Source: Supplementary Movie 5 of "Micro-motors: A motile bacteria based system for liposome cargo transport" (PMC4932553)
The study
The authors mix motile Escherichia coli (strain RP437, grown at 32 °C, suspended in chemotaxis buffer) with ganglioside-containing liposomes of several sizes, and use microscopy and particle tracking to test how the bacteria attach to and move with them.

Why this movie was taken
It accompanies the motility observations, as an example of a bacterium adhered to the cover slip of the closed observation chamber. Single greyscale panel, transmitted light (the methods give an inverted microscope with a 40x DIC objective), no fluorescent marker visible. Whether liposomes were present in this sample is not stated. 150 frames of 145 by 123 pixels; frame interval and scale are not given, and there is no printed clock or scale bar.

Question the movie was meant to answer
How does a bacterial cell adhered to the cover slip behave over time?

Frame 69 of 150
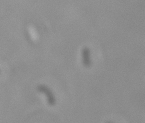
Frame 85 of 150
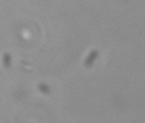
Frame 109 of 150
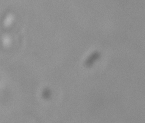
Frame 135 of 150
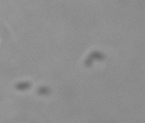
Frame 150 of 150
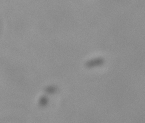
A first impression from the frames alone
A passing body follows the sweep of the rotating pole and leaves along its tangent. The compact body meets the free pole from ahead, stays just outside it through roughly a quarter turn, and leaves in about the tangential direction of the clockwise sweep. Its heading after the encounter differs lastingly from its approach, while its speed changes little. The rod slows during the first part, then catches up. A powered tethered cell may thus act as a rotor that redirects passers-by, by contact, brief sticking or the swirl around it. Such scattering could affect how cells or particles approach a surface with tethered cells. The path already bends the same way before contact, so spontaneous curved swimming is a serious alternative.

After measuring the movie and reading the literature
Spinning stuck bacterium nudges a passer-by around it
In a single encounter, a small moving body met the free end of a stuck, spinning bacterium, went around its rim for about a quarter turn while the bacterium briefly slowed, and left in roughly the direction its earlier curved path was already taking it.

A bacterium stuck to glass by a flagellum spins because its motor turns the cell instead of the filament (established knowledge). The source paper says its Movie 5 shows such rotation. Does this spinning cell steer a passer-by? There is one trackable encounter, and height, passive beads and unpowered cells cannot be tested with these files.

That one encounter is real in the pixels. A small, nearly round body enters at upper left at about 6 px/frame on a gentle clockwise curve. In frame 132 its centre comes within 7 px of the rod axis, about the sum of the half-widths. At that step its heading drops by 37 degrees, towards the sweep and against its own bend; none of 13 far-away points on its path reaches that. It then keeps 5-6.5 px from the axis while going around on the rod's leading side, turning about 3.7 times faster than before at nearly unchanged speed. The rod overtakes it at frame 138 and it leaves almost straight.

The rod slows as they meet, to 9 and 16 deg/frame; no other of 109 unperturbed two-step sums is as low. Template subtraction and 36 synthetic touching tests show the fit does not create this, and the other tethered cell's steps do not covary.

Several measurements speak against a strong reading. Extending the approach arc predicts 94-107 degrees on exit against about 88 observed, so lasting redirection is not shown; what changed is position, 7-13 px outward, and perhaps curvature. A rotor-free swimmer in Movie 1 curves similarly and makes an equal wrong-way kick in 1 of 60 windows, or 8 of 96 including its reversals. Rotors also slow without being touched: this one paused at 53-72, and the lower-left one was slow around 77-84. Two encounters at the lower-left rotor do not repeat the effect, though neither can be tracked through touching.

So the seen part is a one-frame match between closing gap, wrong-way kick and rod slowing, then constant spacing. The inferred part is the cause: short-range mechanical interaction (about 0.7), most likely contact (about 0.55), with near-field swirl inseparable. No claim is made beyond this pair.

The source paper does not report the encounter in the four main figures, passages or supplement text read. The closest opened paper describes E. coli scattering forward off fixed micro-obstacles at unchanged speed. Here the obstacle is powered and slows as they meet: a modest new case of a known kind, to be tested over many encounters, both rotation senses and passive beads.

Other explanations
1. Spontaneous turning plus chance overlap (about 0.2). For: a rotor-free swimmer in Movie 1 bends clockwise at about 2-7 deg/frame and 5-8 px/frame early on, sometimes over 19 deg/frame in short windows, and makes equal wrong-way kicks in 1 of 60 windows or 8 of 96; net exit heading fits the extended arc. Against: kick and rod slowing start in the same frame as the closing of the gap.
2. Swirl alone, no contact (about 0.1). For: kick in sweep direction. Against: no clear excess bending before the gap closes (3.7 ± 0.5 against 4.8 ± 0.8 deg/frame), and flow does not readily explain the rod falling to a third of its speed. Swirl and lubrication at touching distance cannot be separated from contact.
3. Brief sticking (about 0.05). For: constant separation for 5-6 frames. Against: the body slides along the rod (11.7, 6.1, 12.3 px from its centre) and leaves at unchanged speed.
4. Coincidental motor slowing (included in 1). The central rod paused by itself at 53-72 and the other rotor slowed at 77-84.
5. Timing or tracking artefact (under 0.05). The two rotors' steps are uncorrelated (r = 0.08, n = 120), body speed does not dip, template subtraction agrees, and synthetic touching gives no false slowing (36 tests).

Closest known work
PMC6739365 (opened, passages read): E. coli near glass among fixed microparticles; forward scattering is near-tangential and brief with minimal change in speed and direction, while head-on tumble-collisions slow the cell. Same: brief near-surface encounter at unchanged speed and onward motion. Different, and what is left as new: the obstacle is a rotating cell, it slows during the encounter, and the kick is in its sweep direction, in one event.
PMC4438609, PMC13078776 (abstract openings only): circular or clockwise surface swimming, which accounts for the curved approach.
PMC10381017, PMC9426426 (abstract openings only): tethered-cell assay and motor stall torque.
No paper on a passer-by deflected by a tethered rotating cell came up in ten title-and-abstract searches, a limited test.

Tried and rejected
- Lasting heading change: exit about 88 deg against 94-107 deg extrapolated; not shown.
- Long-range swirl: no clear rise in bending before the gap closes.
- Rod speeding up beforehand (three-step sum 116 deg at 128-130; 1 of 106 unperturbed windows reaches it): similar bursts at frames 8-12; not claimed.
- Lower-left rotor, swimmer at 62-80: headings -126, -115, -126 deg before, across and after; images overlap and darken at 71-74, suggesting different heights. Rotor not trackable at 68-74; slow at most steps of 77-84 after the swimmer had moved off. It neither repeats the effect nor cleanly serves as a no-contact control.
- Lower-left rotor, slow dark body from 135: rotor steps 31-59 deg/frame at 132-139, no slowing before the images merge; not trackable at 140-144.
- Free-swimmer kick rate rests on one Movie 1 cell, whose later track includes reversals and is less reliable.
- Body identity: nearly round (axis ratio 1.03-1.17), similar contrast before and after; short cell, tilted cell or liposome-carrying cell cannot be told apart.
- Movie 1 colour-dot tracking failed; replaced by grey segmentation.

